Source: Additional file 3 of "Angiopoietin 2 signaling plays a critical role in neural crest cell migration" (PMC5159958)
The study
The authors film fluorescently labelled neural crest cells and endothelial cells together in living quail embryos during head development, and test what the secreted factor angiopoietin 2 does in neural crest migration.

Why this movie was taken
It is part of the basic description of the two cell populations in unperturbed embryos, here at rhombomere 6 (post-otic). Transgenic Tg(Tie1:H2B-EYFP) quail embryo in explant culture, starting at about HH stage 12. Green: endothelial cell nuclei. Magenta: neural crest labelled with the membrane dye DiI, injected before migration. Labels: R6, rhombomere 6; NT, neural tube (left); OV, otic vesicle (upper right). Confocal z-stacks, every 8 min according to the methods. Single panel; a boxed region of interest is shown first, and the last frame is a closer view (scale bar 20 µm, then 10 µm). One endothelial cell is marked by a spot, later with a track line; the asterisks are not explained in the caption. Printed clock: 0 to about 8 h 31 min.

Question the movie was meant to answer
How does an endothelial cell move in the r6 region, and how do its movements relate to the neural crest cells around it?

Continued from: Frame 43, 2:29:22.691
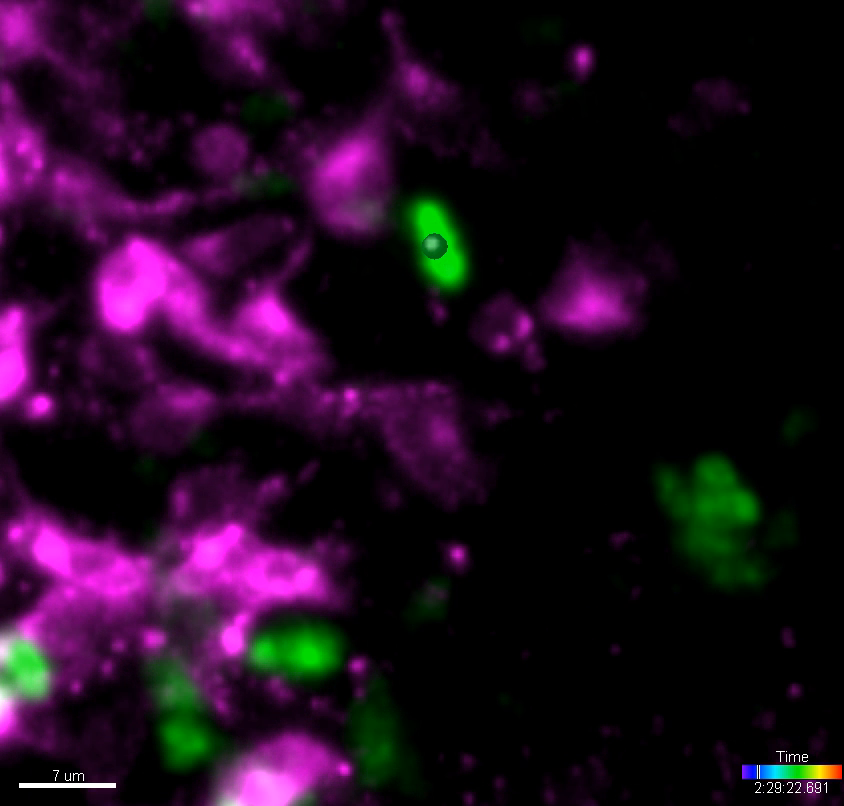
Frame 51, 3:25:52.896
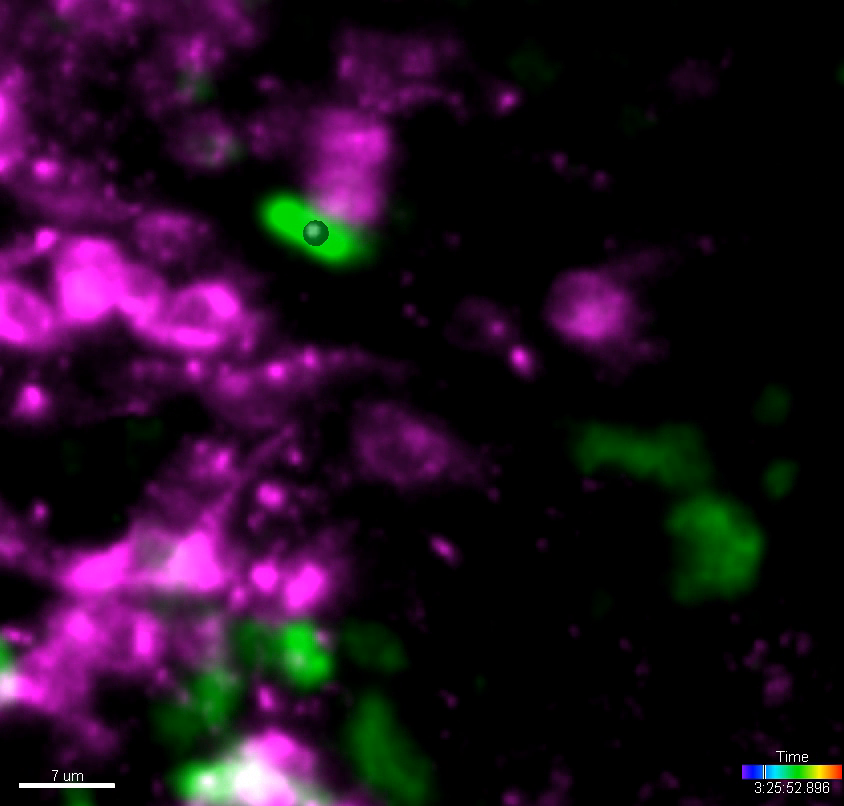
The marked endothelial cell now truly migrates, heading toward the neural tube, opposite to the crest stream's expected outward route. Its nucleus travels about 8 to 9 µm medially in 56 minutes while the rostral and lateral crest cells show little net displacement, so drift cannot explain it. The nucleus rounds, swings mediolateral and then elongates past the caudal edge of the rostral crest cell, probably pulled through a tight space by actomyosin forces. By 3:20 the two overlap in projection, making contact plausible, but they do not travel together.

That crest cell probably divides as the endothelial cell slides past. It draws in its processes and stays a smooth sphere about 6 µm across from 2:52 to 3:14; six minutes later a waist pinches it into two similar lobes along the head-to-tail axis. Rounding followed by a furrow fits mitosis better than squeezing, although no crest chromatin marker confirms it.

The beaded strand loses its link to the weakly labelled lateral cell by 2:52, so that chain was temporary. Farther lateral, a lumpy Tie1-reporter mass extends medially and resolves into two likely nuclei, suggesting that endothelial cells there are rearranging too.

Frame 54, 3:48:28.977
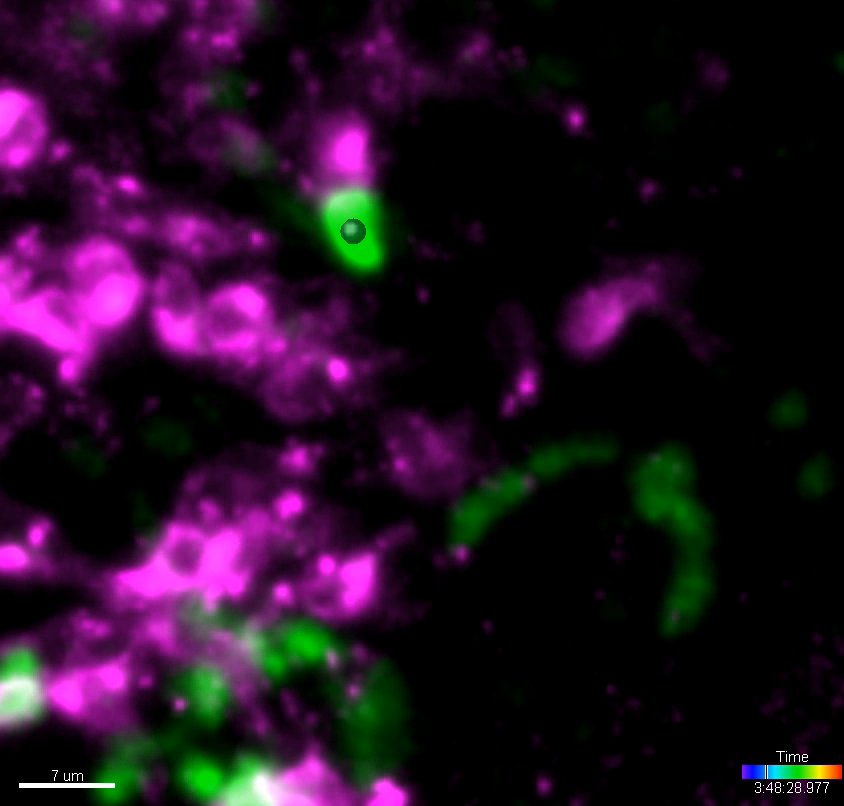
The marked endothelial cell stalls and reverses instead of continuing toward the neural tube. Its nucleus edges about 1 µm further medially by 3:31, then returns about 4 µm laterally, swings toward head-to-tail and shortens, ending directly caudal to the rostral crest cell. Neighbouring crest shifts only a little over 1 µm laterally in the same 17 minutes, so drift explains about a third of the return and the rest is the cell's own reversal. The rostral crest pair, probably newly divided, narrows almost in place and still overlaps the nucleus in projection. Contact may have halted the cell, or it may simply be repolarising.

The lateral endothelial cells are more active. The medial nucleus separates by 3:31, moves medially and caudally against the drift, then stretches to about 14 µm by 3:48, its tip nearing a weakly labelled crest cell. The rounded mass beside it thins into a second curved nucleus. Both are probably elongating along matrix or a forming cord.

In the caudal stream, reporter signal leaves a crest cell's DiI-free centre, so that hollow is probably the crest nucleus and the endothelial overlap was temporary.

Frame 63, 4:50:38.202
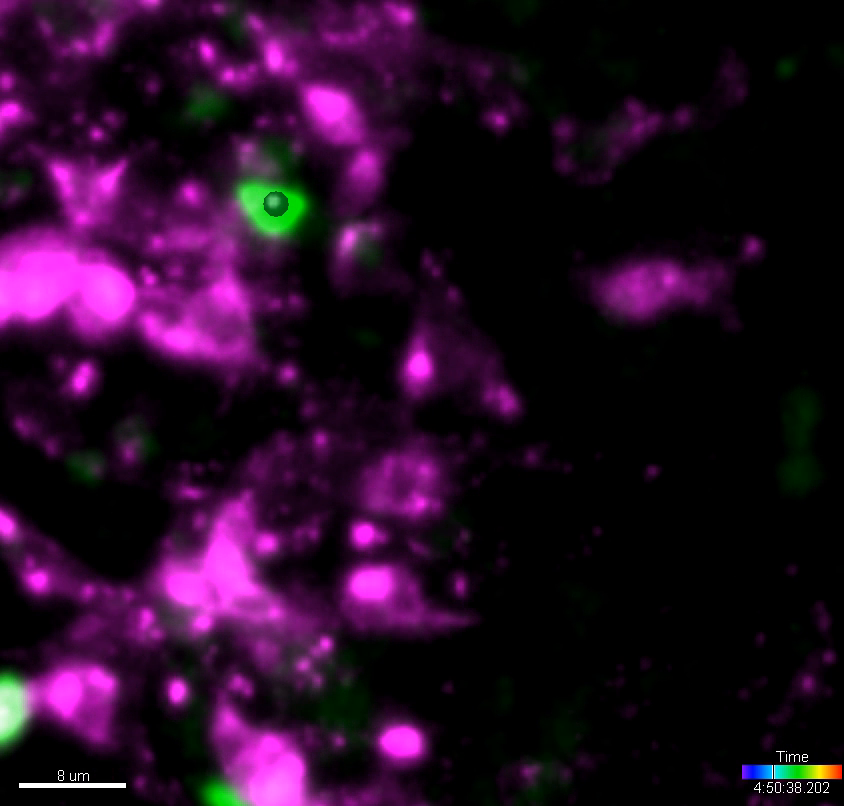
The marked endothelial cell resumes migrating toward the neural tube, against the crest's expected outward route. It rounds and hesitates until about 4:05, then its nucleus elongates and moves roughly 7 to 8 µm medially by 4:33, while medial crest cells barely shift, and then pauses and shortens by 4:50. Reversal at the rostral crest cell was therefore temporary. Dim reporter signal extends medially before the move and trails caudolaterally during it; this may be H2B-EYFP outside chromatin in a leading process and tail, or separate dim nuclei.

The rostral crest pair extends caudally along the departing nucleus's lateral side, then separates into two distinct bodies, as expected if it had divided. Crest thus occupies space the endothelial cell is leaving, while the lateral crest cell sends a process outward: neighbours do not move together.

Both lateral Tie1 arcs break into pieces within 6 minutes, so my two stretched nuclei were probably several overlapping ones. Their later fading, like the caudal cluster's, probably reflects lost depth, since the marked nucleus stays bright.

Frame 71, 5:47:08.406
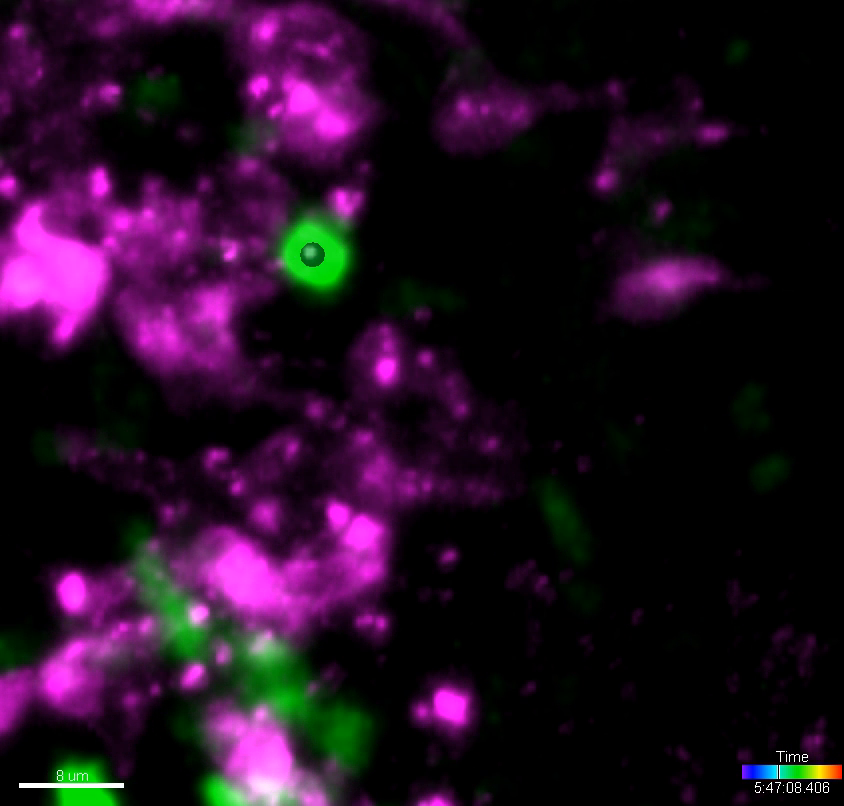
The marked endothelial cell turns back again, now moving outward with the crest's expected direction. It hardly advances until about 5:13, then its nucleus elongates rostromedial to caudolateral, and it rounds up about 5 µm caudolaterally by 5:47. Over half of that comes in the last 6 minutes, while nearby crest cells shift much less, so drift cannot explain it. Dim reporter signal already lay on this side, so what I took for a tail may be a process reused as a front, or a separate dim nucleus.

Crest cells keep moving independently. Rostrally, a weakly labelled cell emerges by 5:13 and travels outward ahead of the endothelial cell, while the lateral crest cell extends a thin outward process by 5:24 and has largely withdrawn it by 5:41, as if probing.

In the caudal stream, several Tie1-reporter nuclei appear between 4:56 and 5:13, probably through a depth change. They persist as an oblique, roughly 22 µm band threading between crest cells, suggesting a forming cord.

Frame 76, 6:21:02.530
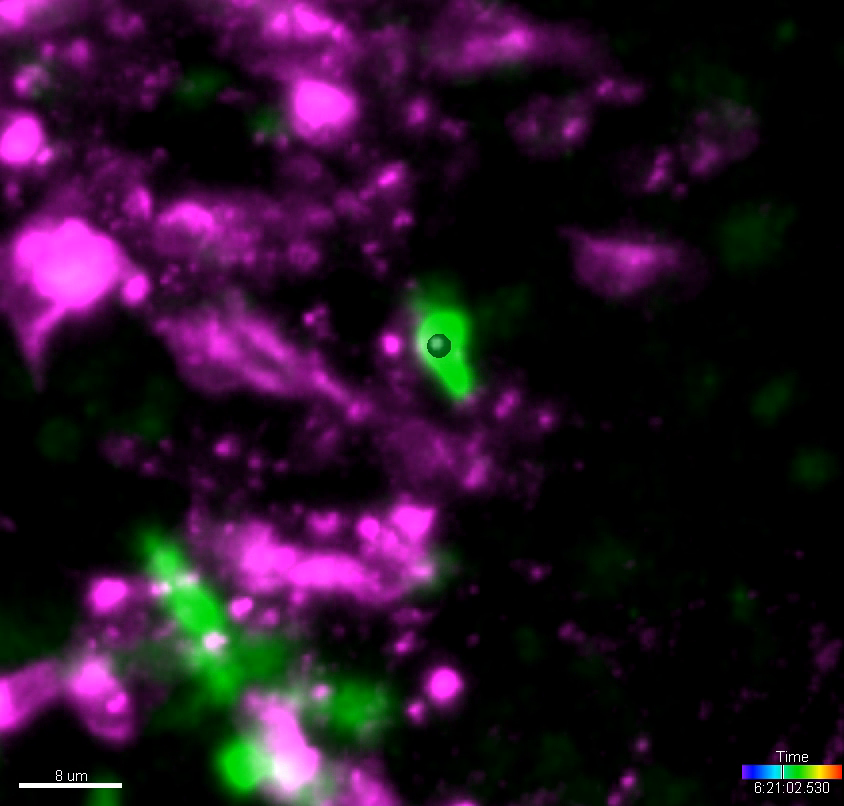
The marked endothelial cell makes its fastest run so far, outward and caudally. Its nucleus covers about 11 µm between 5:47 and 6:04, roughly 0.6 µm/min, while nearby crest cells shift only a few micrometres, so this is active migration. It crosses a DiI-poor space, overlaps the edge of a small rounded crest cell by 5:58, and passes lateral to it. It then slows to about 2 µm, mostly caudally, in 17 minutes, while its nucleus becomes triangular and then tapers caudally. This suggests repolarisation, perhaps prompted by crest contact, though matrix could also steer it.

Crest responses differ. On the neural tube side, a crest cell elongates into a laterally and caudally tapering spindle, roughly following the endothelial cell's heading but well behind. The lateral crest cell instead withdraws its outward process and shifts about 3 µm medially. Neither pattern shows clear leading or following.

The caudal Tie1-reporter band persists, its nuclei rearranging into an elongated oblique segment, which supports a forming cord.

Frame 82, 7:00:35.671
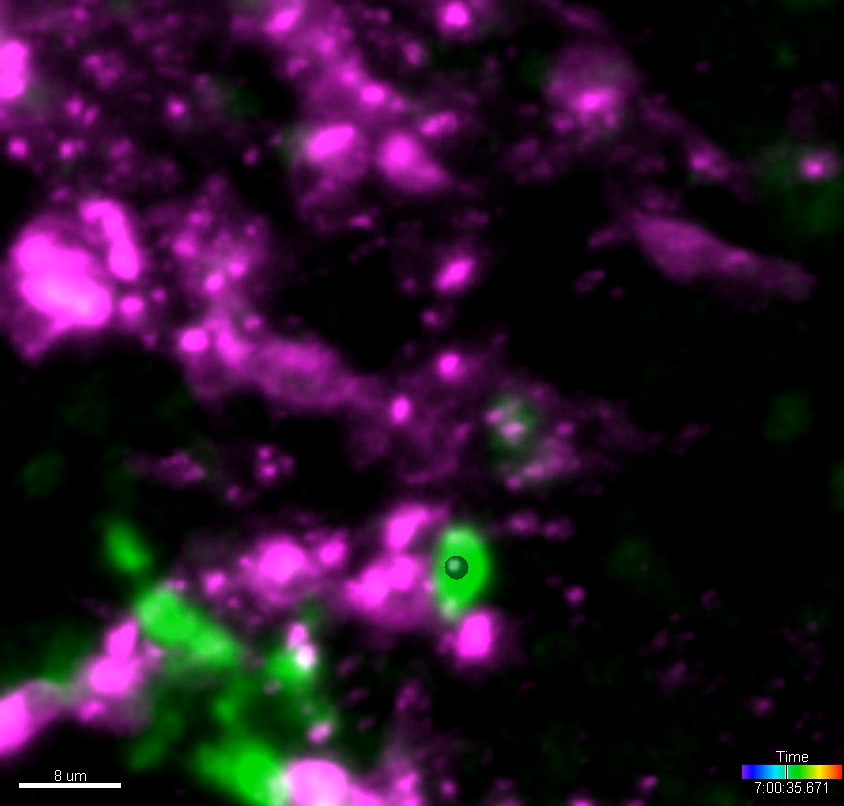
The marked endothelial cell makes its fastest run yet, almost straight caudally. Its nucleus covers about 12 µm by 6:32, at roughly 1 µm/min, then slows sharply beside the lateral end of strongly labelled caudal crest cells, shortening only slightly and staying oval by 7:00. Medial crest cells barely shift, so drift cannot explain the run. Contact may be slowing it, although a lost front or resistant matrix would look similar. A small DiI-bright body moves about 4 µm rostrally to meet the nucleus, but it may be only a fragment.

Weakly labelled crest extends laterally across the vacated path by 6:43–6:54, consistent with following or simply filling available space. The lateral crest cell instead rounds, then elongates outward by 7:00, diverging from the endothelial cell's course. One endothelial cell therefore does not direct all its neighbours.

Dim reporter signal stays behind as the marked nucleus leaves, so at least some of what I considered a tail or process is probably separate nuclei.

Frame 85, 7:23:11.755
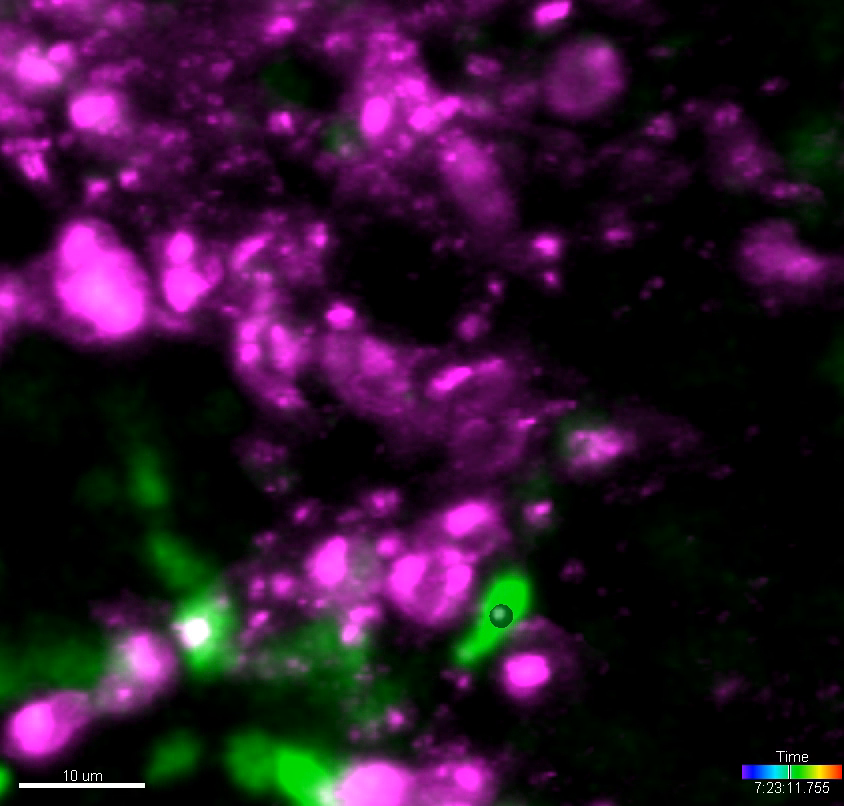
The marked endothelial cell resumes caudal migration after its pause, apparently squeezing between crest cells. Its nucleus shifts about 3.5 µm laterally, but the crest cells beside it do the same, so that part is drift. Its own gain is 3 to 4 µm caudally, mostly in the last 6 minutes. The nucleus first elongates against the small DiI-bright body, then tilts so that its narrow tip slips along that body's neural tube side. Crest contact therefore slowed or deflected it at most, and the shape suggests actomyosin drawing a stiff nucleus through a gap.

The DiI-bright body now has a fainter rim about 6 µm across, so it is probably a small rounded crest cell rather than the fragment I suspected.

Weakly labelled crest still spans the vacated path, without closing on the endothelial cell. The lateral crest cell draws its rear outward by about 8 µm, roughly twice the drift, as its front reaches the edge of the view, so it is probably retracting its tail while advancing. More rostrally, another crest cell rounds smoothly, perhaps before division.

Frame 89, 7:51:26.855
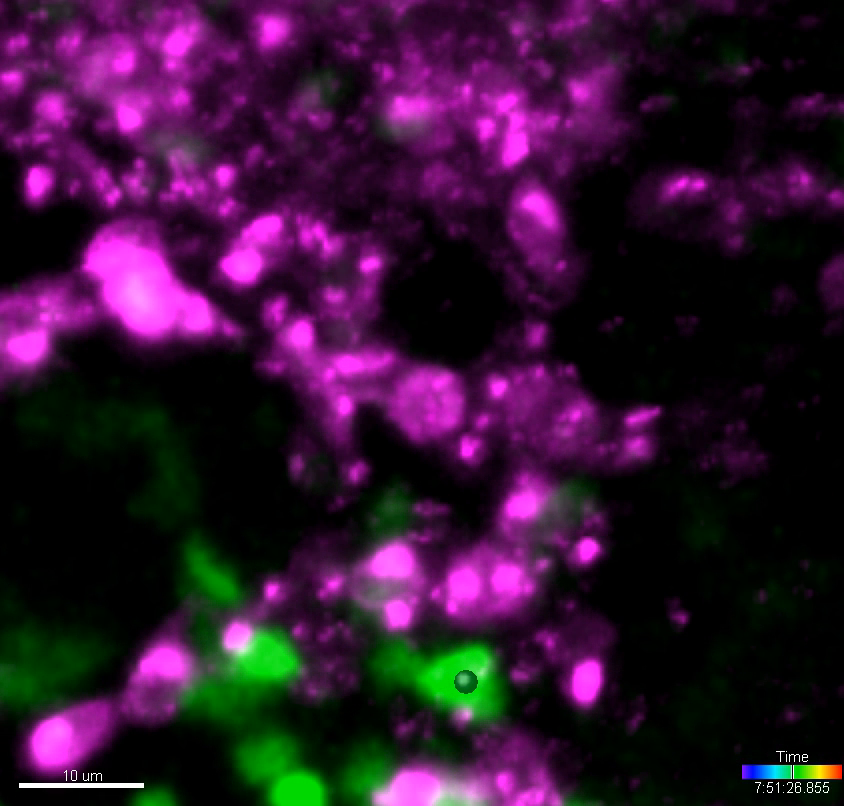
The marked endothelial cell moves on caudally and turns back toward the neural tube. Its nucleus travels about 5 µm caudally and 3 µm medially, mostly before 7:46, while adjacent crest cells shift 4 to 5 µm laterally, so relative to them it makes roughly 7 to 8 µm of medial progress. The nucleus shortens, swings head-to-tail by 7:46, then broadens as its advance stalls, suggesting a pause or repolarisation.

It leaves the small rounded crest cell behind, so that contact was passing. It now abuts dimmer Tie1-reporter signal on its medial side, while the next bright endothelial nucleus emerges from crest overlap; their separation falls from about 24 to 16 µm. The cell may be joining a cord, though a depth change could have revealed these nuclei.

Crest cells do not clearly follow: one on the vacated path rounds by 7:40 and stays round. The more rostral rounded cell loses its outline without visible daughters, so division there remains unsupported.

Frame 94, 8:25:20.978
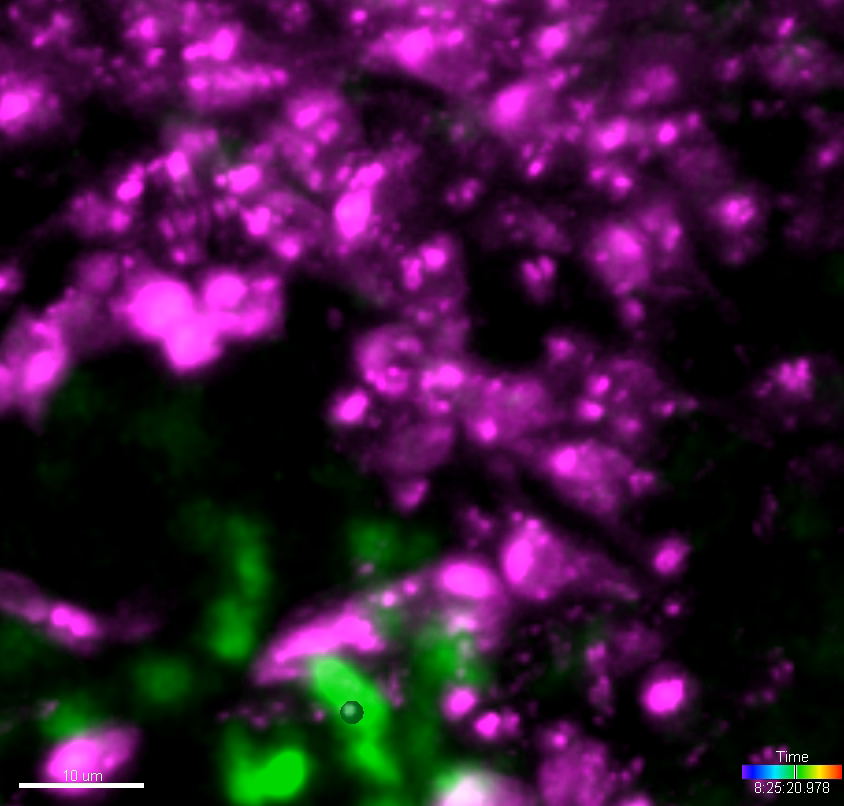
The marked endothelial cell heads back toward the neural tube while the crest around it moves outward. Its tracked position shifts about 9 µm medially and 2 µm caudally, fairly steadily, whereas DiI-labelled crest across much of the view shifts about 3 to 9 µm laterally. Unmarked Tie1-reporter nuclei nearer the neural tube shift only about 2 µm, so tissue drift is probably small. The gap to the small rounded crest cell it left widens from roughly 10 to 25 µm.

It also meets another endothelial nucleus. The medial neighbour closes in by 8:08, and at 8:14 they form one mediolateral body in projection, which then swings into an oblique, two-part strand about 11 µm long. This strengthens the case for joining a cord. However, the nuclei can no longer be told apart with confidence, and reporter signal persists laterally near the starting position, so some of the tracked movement may come from the merger.

A caudal crest cell stretches into a spindle and travels about 13 µm laterally, ending against the strand's rostral end, so the two populations converge from opposite directions without one following the other. On the path the endothelial cell vacated, the crest cell that had rounded is replaced at 8:08 by two side-by-side lobes, which sit farther apart at 8:14, probably a division.

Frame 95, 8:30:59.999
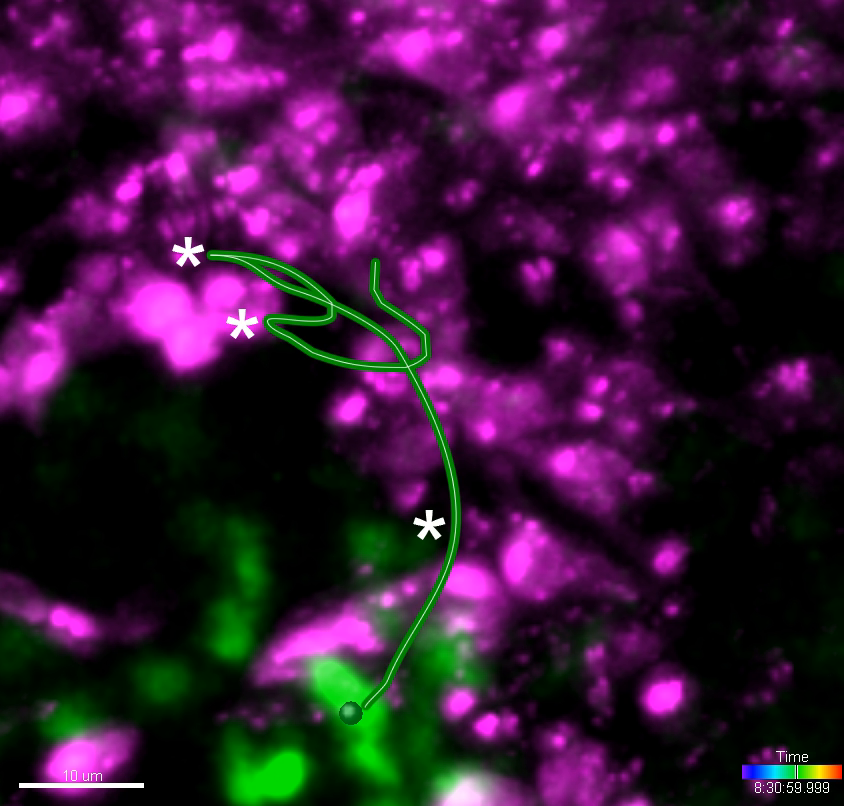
The crest cells and endothelial nuclei show no further movement. Their unchanged shapes suggest this is the same time point with the track added, despite the advancing clock.

The track shows two modes of endothelial migration. For roughly the first five and a half hours the marked cell explores: after drifting or stepping about 8 µm caudolaterally, it makes two excursions toward the neural tube, of about 13 and 10 µm, reversing after both. It then commits to a longer caudal run along a laterally bowed arc, drawn more smoothly than the cell's actual stops and starts. It ends about 36 µm caudal to its start after a path of roughly 90 µm, some of it tissue drift, with the last stretch uncertain because of the nuclear merger. Probably its front repeatedly collapsed and repolarised before one direction persisted; in the vascular plexus of the same quail line, individual endothelial cells also switch direction (PMC2939056).

Two asterisks sit at the medial reversals and one beside the caudal arc, close to where the cell slowed next to strongly labelled caudal crest, so they may mark crest encounters. The crest cells now under the track are not necessarily those it met. Overall, it moves among the crest, often against their outward route, without consistently leading or following. The track alone cannot reveal what signals steer it.

